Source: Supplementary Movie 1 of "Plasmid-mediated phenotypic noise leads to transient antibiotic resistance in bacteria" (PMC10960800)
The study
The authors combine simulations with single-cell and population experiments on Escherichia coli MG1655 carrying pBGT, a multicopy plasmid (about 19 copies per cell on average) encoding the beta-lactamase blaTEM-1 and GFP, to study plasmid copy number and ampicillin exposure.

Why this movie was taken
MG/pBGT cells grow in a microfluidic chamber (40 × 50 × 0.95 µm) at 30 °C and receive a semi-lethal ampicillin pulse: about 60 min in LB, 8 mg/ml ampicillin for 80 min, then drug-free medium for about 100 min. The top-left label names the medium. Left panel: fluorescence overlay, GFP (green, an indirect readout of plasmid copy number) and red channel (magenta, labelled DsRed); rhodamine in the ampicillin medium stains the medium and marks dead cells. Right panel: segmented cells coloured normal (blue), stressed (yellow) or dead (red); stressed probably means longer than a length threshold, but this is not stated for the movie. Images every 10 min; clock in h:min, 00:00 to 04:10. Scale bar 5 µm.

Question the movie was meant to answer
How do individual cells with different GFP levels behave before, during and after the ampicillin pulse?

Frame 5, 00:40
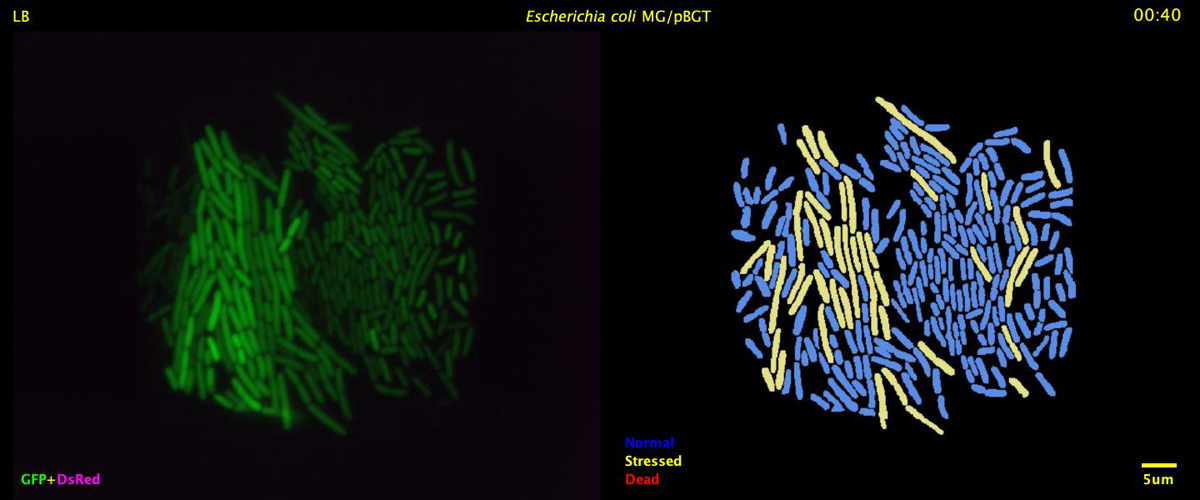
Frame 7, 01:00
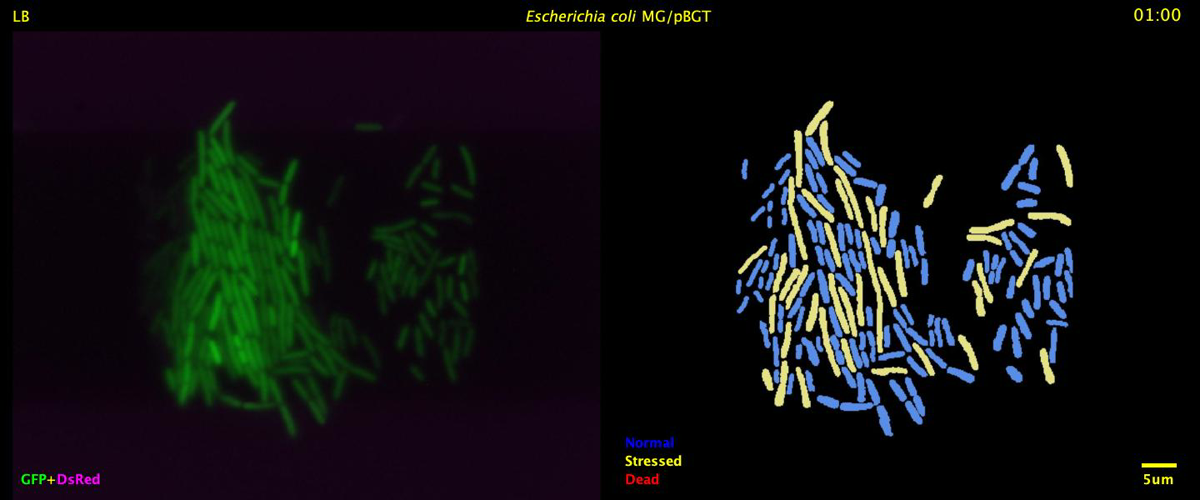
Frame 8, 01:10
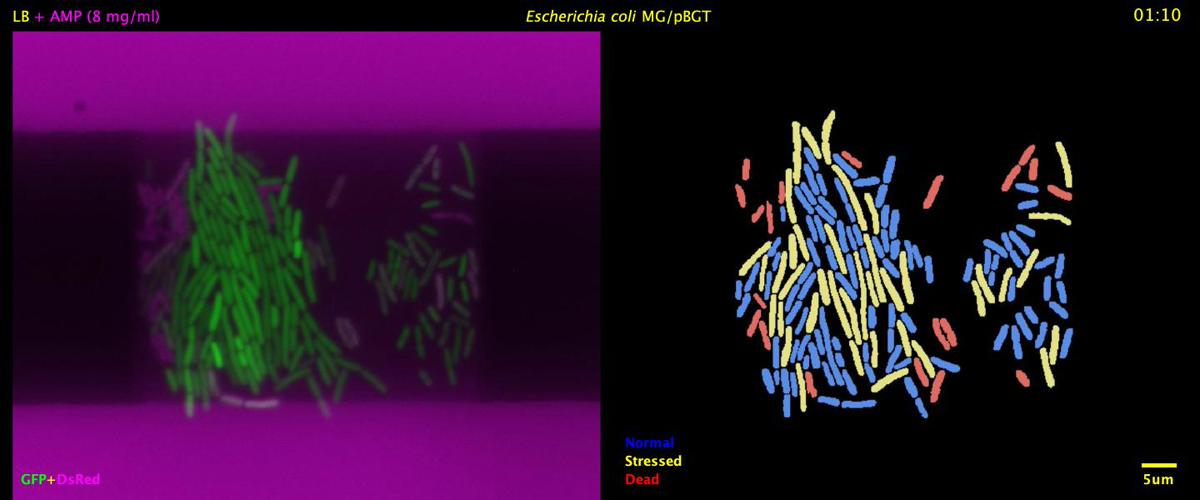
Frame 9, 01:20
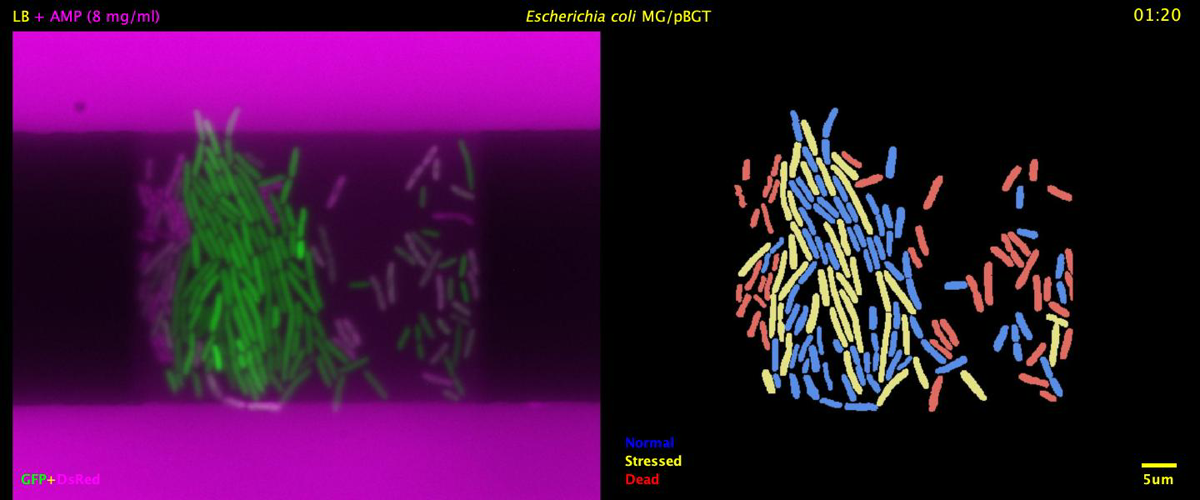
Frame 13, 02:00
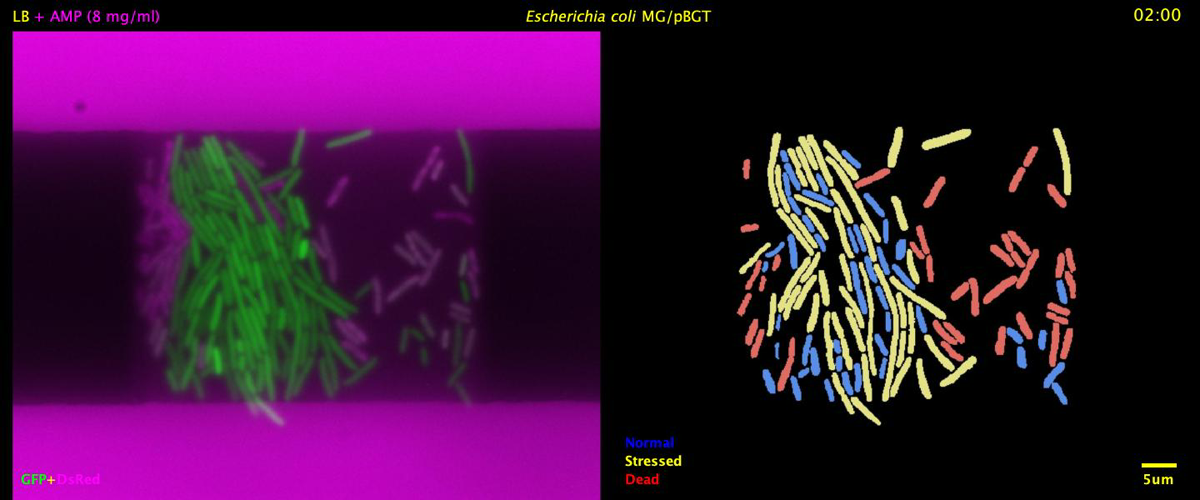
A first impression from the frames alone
Brightest cells are arrested before the drug and remain intact through pulse and recovery. Frames and earlier tracking: both hardly lengthen from before the drug to the end, retain very high GFP and are not classed dead; the edge cell becomes a short, broad oval. One separated from a bright sister that grew and dimmed while it brightened. Knowledge: continued synthesis without dilution by growth raises a stable protein. Inference: GFP may be high because growth stopped, or excess plasmid or expression may have stopped growth. Either would break the simple relation between GFP, copy number and fitness at the top of the distribution. A non-growing cell is also tolerant to beta-lactams, so its survival need not depend on TEM-1.

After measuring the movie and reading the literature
A few very bright plasmid cells barely grow
In one chamber, four of the brightest plasmid-carrying bacteria that could be followed lengthened little or not at all before ampicillin, although most cells only slightly dimmer grew normally; why they stalled, and whether they were alive, cannot be seen.

What could not be tested comes first: copy number, viability and the role of non-growth in survival are invisible here, and no second MG/pBGT movie exists. The claim is about a few cells in one chamber.

Of the two cells named, one fits fully. A bright mother lengthens normally, 4.0 to 4.9 um in 20 min, and divides unequally. The short edge daughter stays at 2.2-2.6 um from frame 5 to the end, widens around drug arrival and brightens from 148 to 184-192, while its sister grows to about 8 um and dims. The low cell is slow, not arrested: about 25% longer in 220 min, not stubby, and later pressed by a neighbour. Neither is classed dead where segmented, and both take up little dye.

Does brightness go with arrest more widely? At the extreme top, perhaps. Before the drug, 3 of 3 followable cells above a mean of about 135 were static or slow: the low cell, a 2 um cell beside it, and a 5.5 um cell above. This was found after looking, the three share one packed patch, and two other such segments could not be followed. Just below that level most cells grow, and across the bright clone growth and GFP are uncorrelated before the drug. Later, a lengthening filament becomes brighter than either named cell. Conversely the 5.5 um cell dims by 38% without growing, and other static cells are dim. Arrest is neither necessary nor sufficient for high GFP.

On cause, one lineage gives an order: brightness first, arrest at birth, then more GFP, which fits synthesis with little dilution. That argues against brightness arising only from arrest, but does not show excess plasmid, since the sister grew. Tolerance is plausible from established beta-lactam biology but untested. Neither cell resumed normal growth in about 100 min of clean medium, so 'intact' is the word, not 'viable'.

The source paper already says that high-fluorescence survivors grew slowly and shows both cells in Fig. 5E. It argues against reduced metabolism because survivors elongate faster on average, and finds no mean GFP change under drug. The nearest other work, PMC9263177, shows bright and slow-growing or non-growing cells with ColE1-type plasmids at high copy and states the feedback between slow growth and copy number.

What remains is a small record, one sister pair and a few neighbours, of a known kind.

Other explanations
1. Excess or runaway plasmid stopped growth (about 25%). For: 3 of 3 followable extreme-top cells slow; slow bright cells at high ColE1-type copy are published. Against: mother and sister of the edge cell, similarly bright, grew; a later brighter filament grew. Copy number unseen.
2. Damaged or dying but sealed cells (about 10-15%, may overlap with 1). For: neither resumed normal growth in about 100 min of clean medium; the edge cell widened around drug arrival. Against: low dye and edge-cell signal rising to about f12-16.
3. Stacked or tilted cells (edge about 5%; low about 15% for its later width). Against: division seen directly, one stable outline, and a compatible short cell in Fig. 5F DIC (my position match, low resolution).
4. Crowding or trapping. For: (236,340), (215,310) and the low cell lie in one packed patch, and some dim non-growers are at packed margins. Against for the edge cell: it faces open space. Not excluded for the other three.
5. Display scaling or bleaching. No clipping in the two cells; scaling between frames is unknown. Bleaching or loss may explain the dimming of (215,310).

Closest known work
Nearest: PMC9263177 (opened, passages). In tunable ColE1-type plasmids carrying sfGFP, single-cell timelapse shows a marked rise in fluorescence of some cells at high induction, slow-growing cells at high copy (orange arrows), runaway replication, and an increasing fraction of non-growing cells with copy number; it also states that slow growth raises copy number further. Same: bright, slow or non-growing plasmid cells without drug. Differs: engineered induction, no ampicillin pulse in the passages read.
PMC10960800 (source, opened): names high-fluorescence slow-growing survivors as a class.
PMC7935883 (keyword search of the text returned no match; abstract only): single-cell plasmid counting, the needed method.
PMC2377270 and PMC11264686 (abstracts only): undiluted GFP marking non-dividers; single-cell phenotypic ampicillin resistance.
Left as new: only a before-during-after ampicillin record of such cells, with one sister pair.

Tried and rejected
Segmentation at threshold 90 merged neighbours; 175 was better but still merges many cells and its tracks favour well-separated ones. Automatic tracks of the sister slipped and of (236,340) failed; the sister was remeasured from segments (29), and (236,340) from segments at f4-6 only (45), so its fate through the pulse is not established. A population-wide rule, brighter means slower, was rejected before the drug. My first draft said the generalisation simply fails; the check of the extreme top made me narrow that. In pulse and recovery the top-bin elongation is near zero (0.010, n=13; 0.001, n=15), but the two named cells supply at least 10 of 34 and 13 of 27 top segments, so this is not independent. The method does detect growth: filaments gave 0.08-0.11 per 10 min.

